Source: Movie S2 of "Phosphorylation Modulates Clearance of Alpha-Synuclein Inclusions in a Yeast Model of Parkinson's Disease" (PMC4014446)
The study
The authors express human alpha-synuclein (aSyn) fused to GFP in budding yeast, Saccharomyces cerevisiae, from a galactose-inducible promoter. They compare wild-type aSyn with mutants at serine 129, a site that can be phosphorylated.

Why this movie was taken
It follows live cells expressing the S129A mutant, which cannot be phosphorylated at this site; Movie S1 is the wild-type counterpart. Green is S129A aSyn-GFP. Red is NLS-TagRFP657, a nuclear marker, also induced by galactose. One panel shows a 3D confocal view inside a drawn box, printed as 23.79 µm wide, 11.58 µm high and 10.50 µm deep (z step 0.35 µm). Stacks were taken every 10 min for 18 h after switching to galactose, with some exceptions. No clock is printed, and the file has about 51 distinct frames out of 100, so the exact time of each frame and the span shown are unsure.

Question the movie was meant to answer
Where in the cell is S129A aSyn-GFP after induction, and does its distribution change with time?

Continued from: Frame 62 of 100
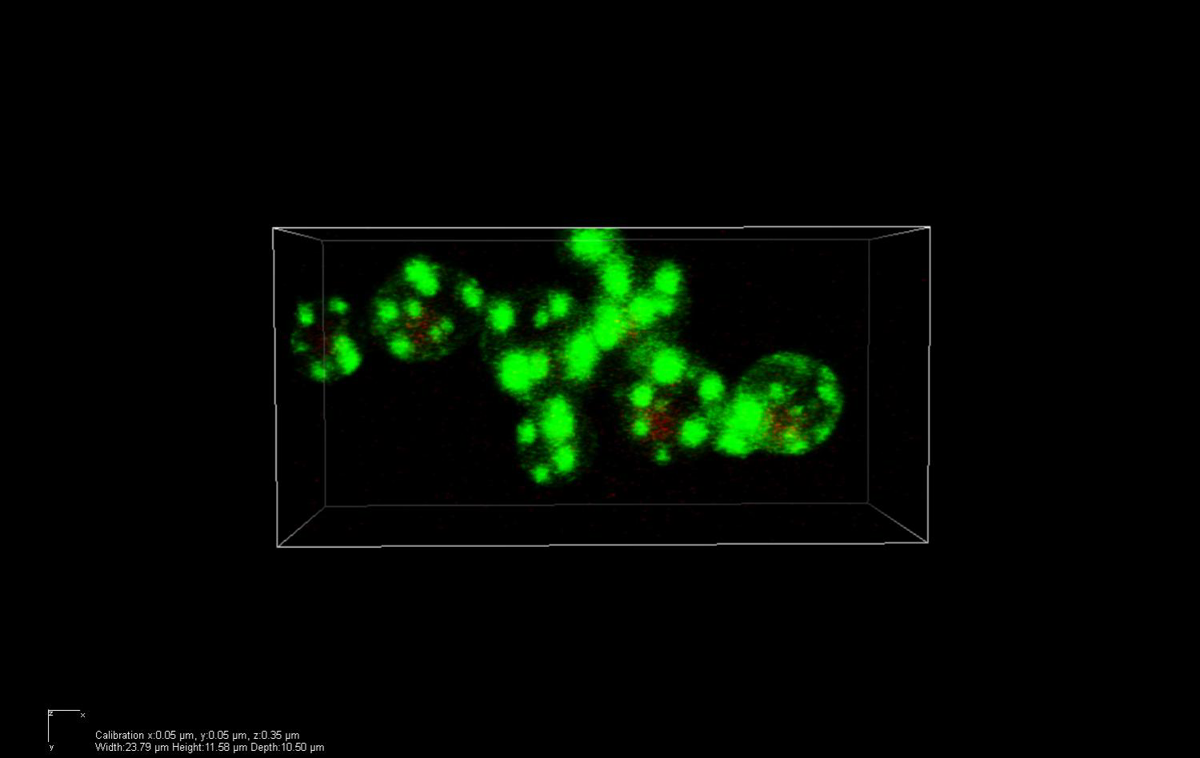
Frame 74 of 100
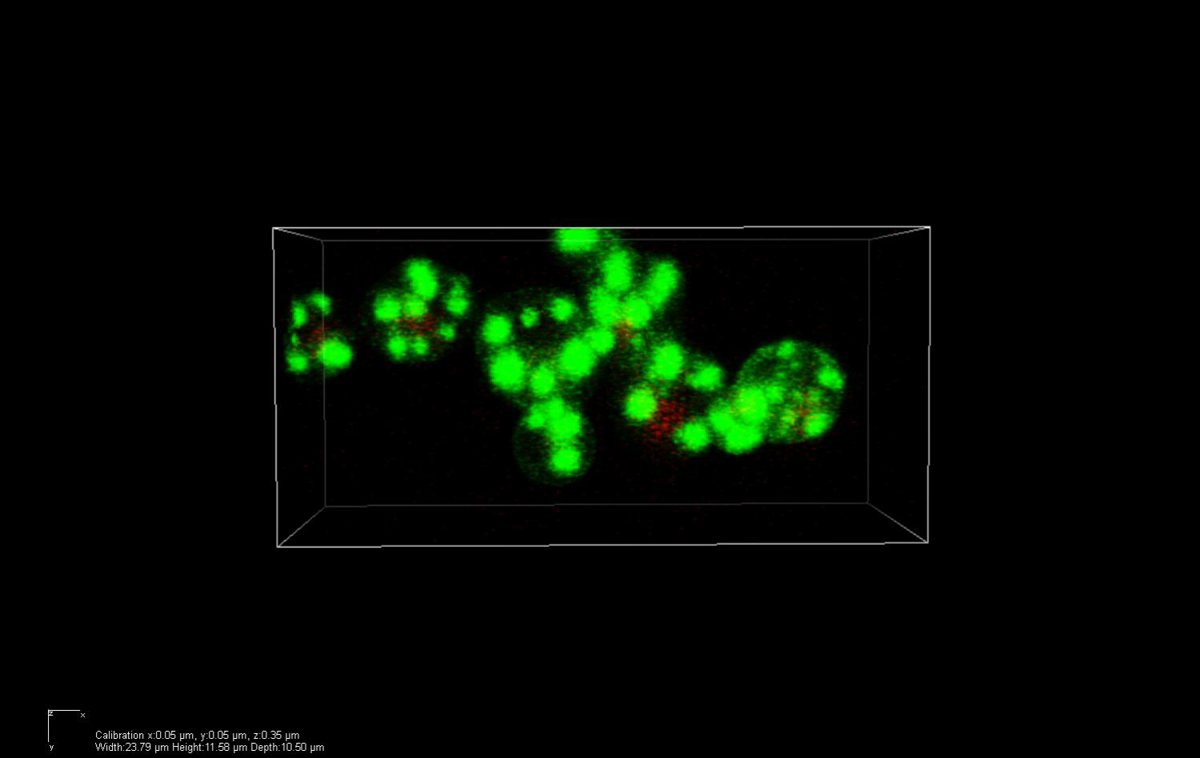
The far-end cell divides its nucleus, confirming that its projection is a bud. Its NLS-TagRFP657 mass elongates toward the projection and then becomes two, one in the mother and one near or inside the bud. This cell, itself born earlier in the movie, has thus grown a bud and passed through mitosis while foci multiply within its still-visible rim.

S129A aSyn foci are mobile and keep consolidating. In the cell below the bright one, two neighbouring foci draw together into one larger focus, and a small one disappears after drifting toward a bigger neighbour. In the probable bud beneath the cell beside the bright one, a small focus closes on its partner and becomes indistinguishable from it. A side focus then reaches the main mass, leaving much of the bud nearly empty inside a faint rim, possibly its vacuole. Such coalescence suits tethered vesicle clusters or sticky aggregates, though overlap along the viewing depth can mimic it.

Contact does not always mean fusion: in that bud's mother, the smaller focus touching the largest separates, touches it again, then sits apart near the junction. NLS-TagRFP657 becomes clearer in the cell below, with the main foci arranged around the nucleus, supporting a largely cytoplasmic location.

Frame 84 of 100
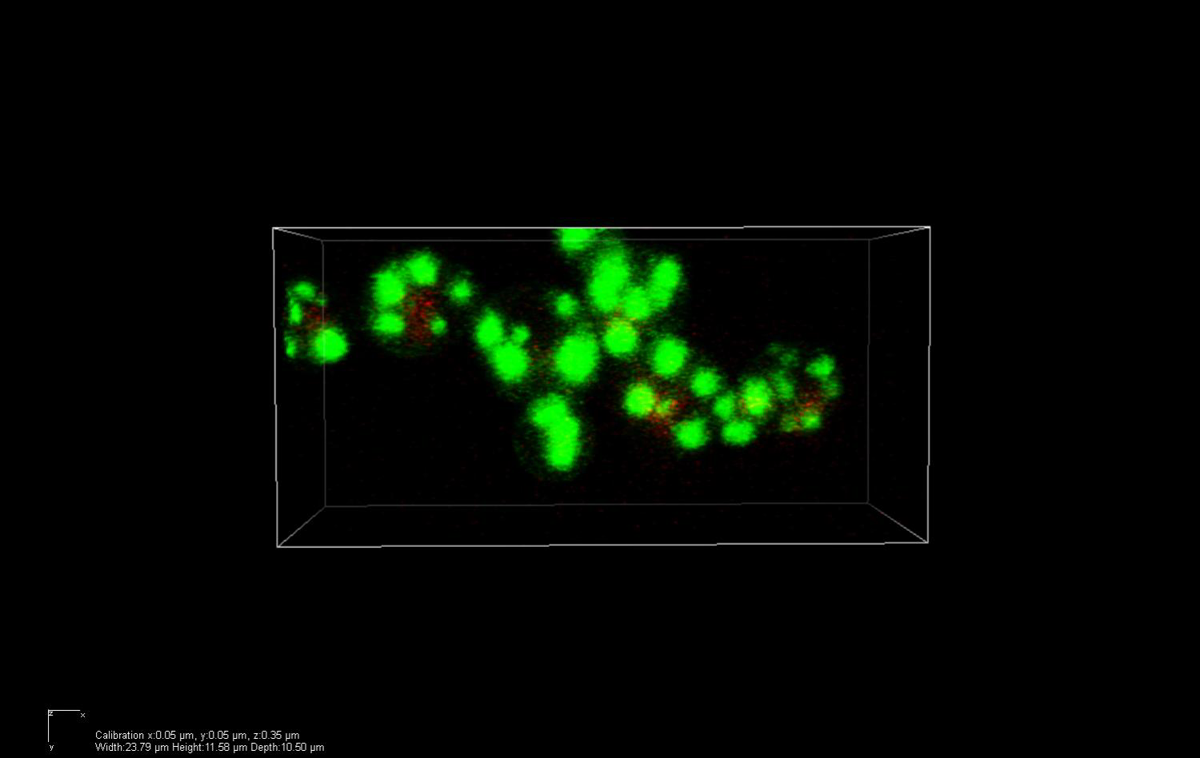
S129A aSyn keeps coarsening into fewer, larger foci. In the cell beside the bright one, the focus near the junction leaves the large one it had touched and merges instead with the other large focus, on the side facing the bright cell. That focus becomes bigger and rounder and stays so, which fits true fusion better than the earlier passing contact did. Foci in its probable bud pack into one thick column, and the uppermost cell's lower pair condenses into one. Compact merged bodies suit tethered vesicle clusters or soft aggregates.

In the last step the far-end cell's rim and diffuse signal nearly vanish, its aSyn-GFP falls to about half, and the dense masses in it and its bud look like smaller, separate foci. The foci do not brighten to match, so recruitment does not explain the loss. A drop confined to a single step, like the bright cell's earlier fade and rebound, is more probably a shift of this cell within the imaged depth than a biological change, although degradation or leakage cannot yet be excluded. Both its nuclei remain visible, and neighbours stay bright, which argues against general dimming.

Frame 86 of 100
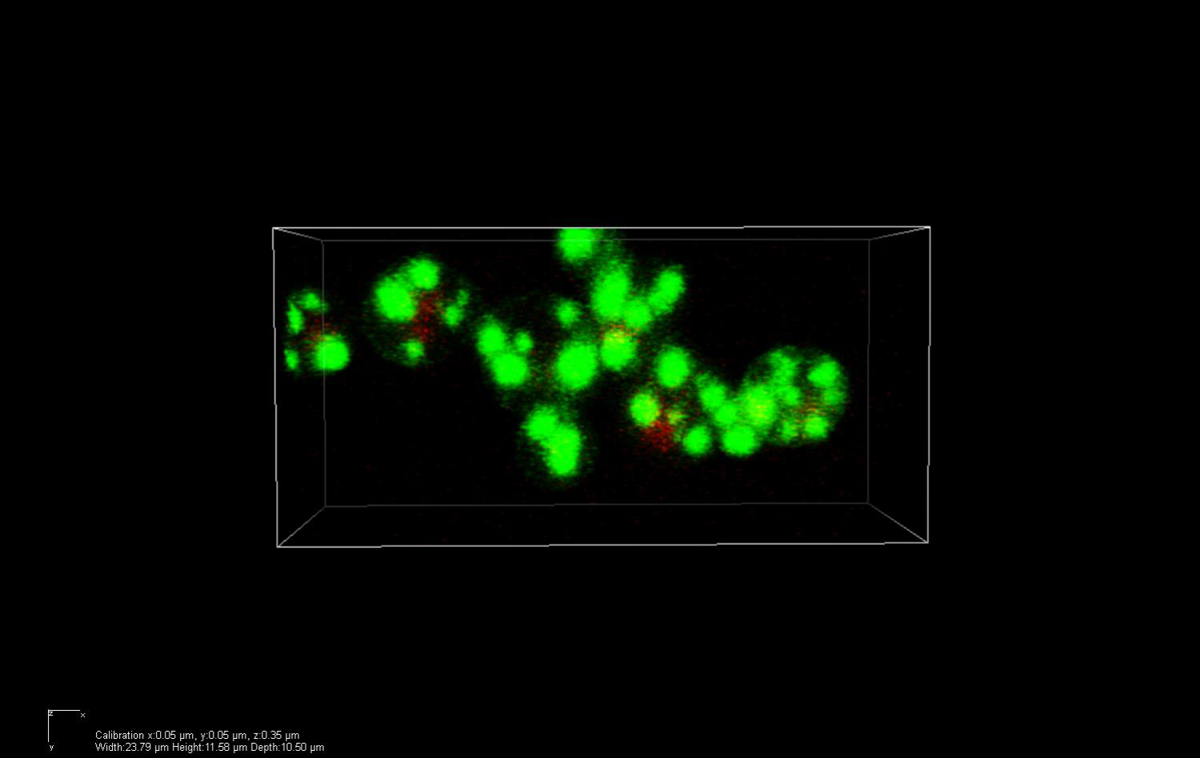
The far-end cell shows its S129A aSyn membrane coat again, so the drop did not last. Its rounded outline and diffuse signal return across the mother and toward the bud, while the foci there brighten or broaden rather than shrink. Release from foci back onto membrane therefore explains this poorly, and such a quick rebound argues against degradation or leakage from a dying cell. Fresh synthesis is possible if there was a gap between recordings, but a temporary shift in depth or detection is likelier, even though NLS-TagRFP657 persisted. Membrane-bound aSyn and foci still coexist in this cell.

In the uppermost cell, two foci on one side of the nucleus give way to one larger body, probably by fusion, although the lower one may instead have moved to become the small spot now below the nucleus. Elsewhere the large foci persist, with the cell below keeping them mostly around its nucleus.

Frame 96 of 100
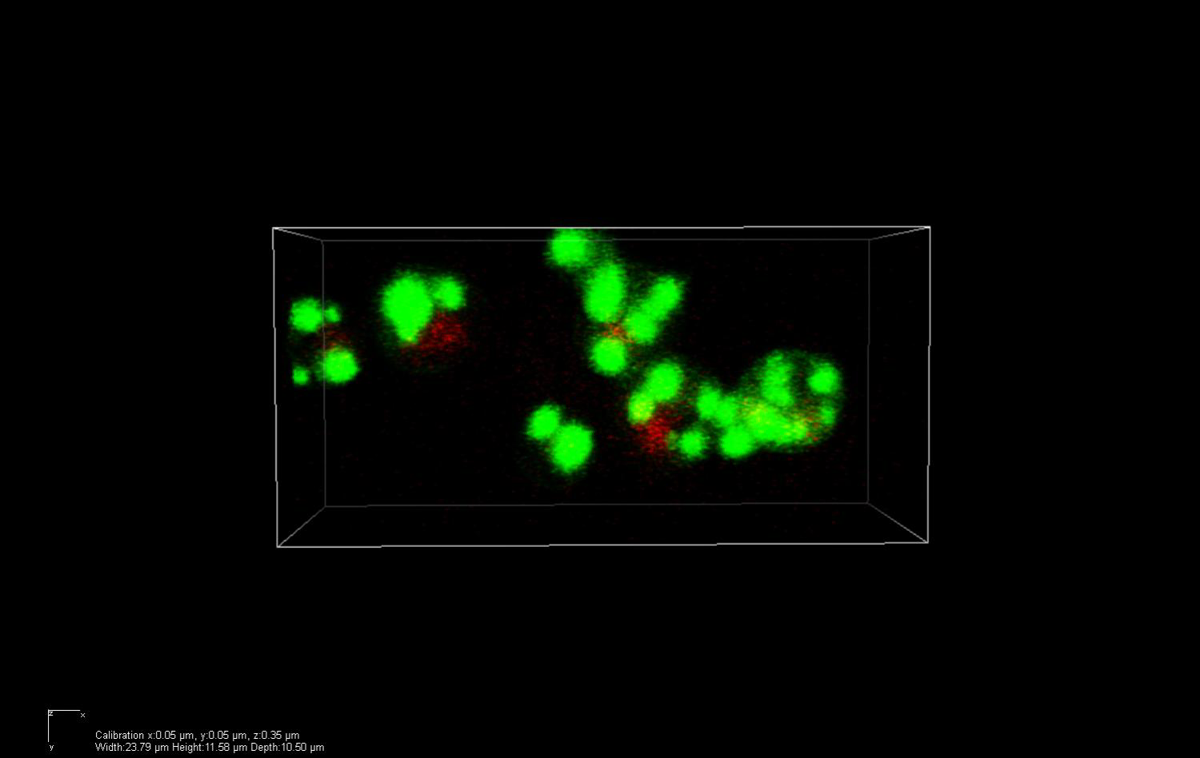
The cell beside the bright one loses all its S129A aSyn-GFP in one step at the end, probably because it dies. Several large foci and the diffuse signal fall to background together, and the compact NLS-TagRFP657 region goes too. A faint, diffuse signal in the marker's channel nevertheless still fills a cell-sized area there, so a cell body probably remains. This suits lysis, with nuclear marker or autofluorescence spread through the corpse, better than a cell leaving the imaged volume. In other yeast work S129A leaves more cells with aggregates and with leaky membranes [PMC4920419]. How large foci could vanish so completely is unclear; loss of protein or quenching of GFP are guesses, and departure is not excluded. Its probable bud keeps both foci in place, so it was probably already a separate daughter, or never its bud, although its faint rim also fades.

Before this, coarsening continues. In the uppermost cell, two large foci round up into one, and a smaller one then touches it, leaving the nucleus exposed beside it. In the probable bud, the thick column resolves into two round bodies, so packing there had not been complete fusion.

The far-end cell keeps its membrane signal alongside its foci.

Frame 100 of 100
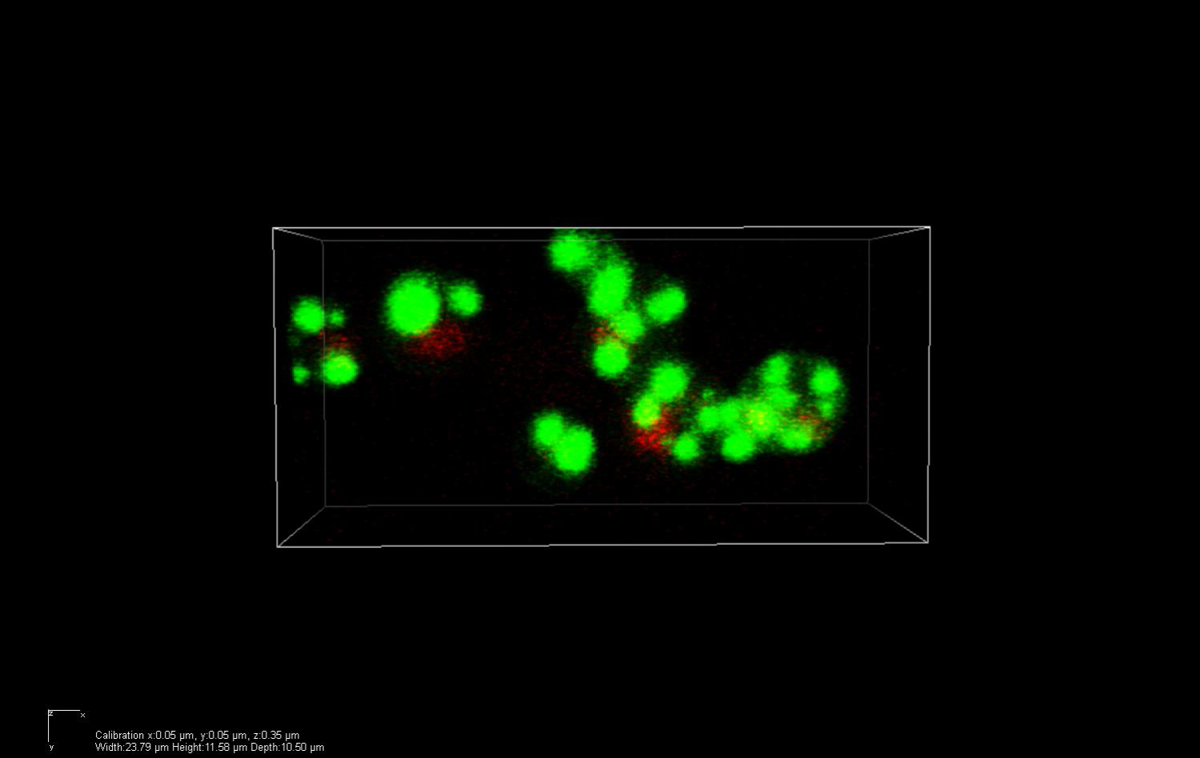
S129A aSyn ends the movie mostly in large, persistent cytoplasmic foci that still touch, part and rearrange. In the uppermost cell, the smaller focus first comes away from the large one near the cell edge, so that had been only contact. It then disappears as the large focus rounds up beside the nucleus. Fusion is likely this time, though the small focus could lie hidden behind it. In the bright cell, an elongated chain of foci pulls apart into separate bodies, while the two foci in the probable bud press together without merging. Such reversible contact suits tethered vesicle clusters or soft aggregates; the movie cannot separate these.

The lost cell's aSyn-GFP does not return, unlike the far-end cell's temporary loss, while the faint haze in the nuclear marker's channel persists over the same area. A dead cell that stayed in place is therefore likelier than one that drifted away. The far-end cell keeps a partial rim with its foci.

Overall, S129A aSyn went from membrane to foci at different times in different cells. Phosphorylation at S129 is therefore dispensable for forming foci; whether it alters their timing or number cannot be read from these cells alone.

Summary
Galactose relieves repression of Gal4, so these yeast cells make S129A aSyn-GFP and the nuclear marker. Early on (frames 1–4), aSyn mostly coats the cell edge, probably the plasma membrane, while one cell is already far brighter. By frame 18 the rims are nearly complete and the first lasting focus has appeared. Foci multiply by frame 31, then enlarge and become fewer in most cells as rims thin, suggesting recruitment from the membrane pool plus fusion. Cells still divide: the cell below the bright one passes a nucleus into the far-end bud (frames 22–24), the uppermost cell into its bud (frames 40–44), and the far-end daughter divides its own nucleus into a new bud (frames 68–72). The far-end cell stays nearly smooth until between frames 50 and 62, and keeps a partial rim at the end. NLS-TagRFP657 is weak in one cell from the start and brightens throughout. By frame 100 most aSyn lies in large foci. One cell lost all its aSyn-GFP by frame 96 but left a faint cell-sized haze in the marker's channel, so it probably died. If the frames span 18 h evenly, frames 18, 50 and 84 fall near 3, 9 and 15 h; if the 51 distinct images are consecutive 10-min stacks, the whole movie covers only about 8 h.

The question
The movie answers it clearly for the broad pattern: S129A aSyn-GFP starts mainly at the cell edge and redistributes into cytoplasmic foci. Frame 1 shows faint rims, frame 18 fuller rims with first foci, frame 50 many foci beside one nearly smooth cell, and frame 100 large foci with little rim. Most foci lie outside the NLS-TagRFP657 regions, although overlap in depth leaves some positions uncertain. The wild-type movie looks different: most cells keep a clear rim to the end, only some have small foci, and about four cells become roughly twenty, against about five becoming eight here. S129 phosphorylation is thus dispensable for foci, and its absence goes with more foci and less growth, in line with other yeast work [PMC4920419]. One field each, with expression and display scale unmatched, cannot prove the cause. The answer is also partial for timing and mechanism: there is no clock, and no marker separates vesicle clusters from aggregates.

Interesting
1. Daughters begin with a smooth rim and form foci later: the far-end daughter long after it receives its nucleus (frames 24–62), the uppermost bud sooner (frames 31–62). The order is clear; the cause is a guess. A daughter may need time to pass a concentration threshold, as other yeast work suggests [PMC6484782], or lack vesicles to cluster. Test: measure aSyn per cell at focus onset in many mother–daughter pairs, and photoconvert aSyn in mothers to see whether seeds are inherited.

2. Foci touch, part and sometimes round into larger bodies (cell beside the bright one, frames 60–84; uppermost cell, frames 84–100). This suits tethered vesicles or soft aggregates. Coarsening is likely, but individual fusions are less certain because of overlap. Test: faster imaging, photobleaching of half a focus, and correlative electron microscopy.

3. A cell full of large foci goes dark in a single step while a faint haze stays in its place (frames 94–100). Death is likelier than departure, but this is one cell and the link to foci is a guess. Test: add a membrane-integrity dye and transmitted light, and compare death rates with focus load in wild-type and S129A cells.

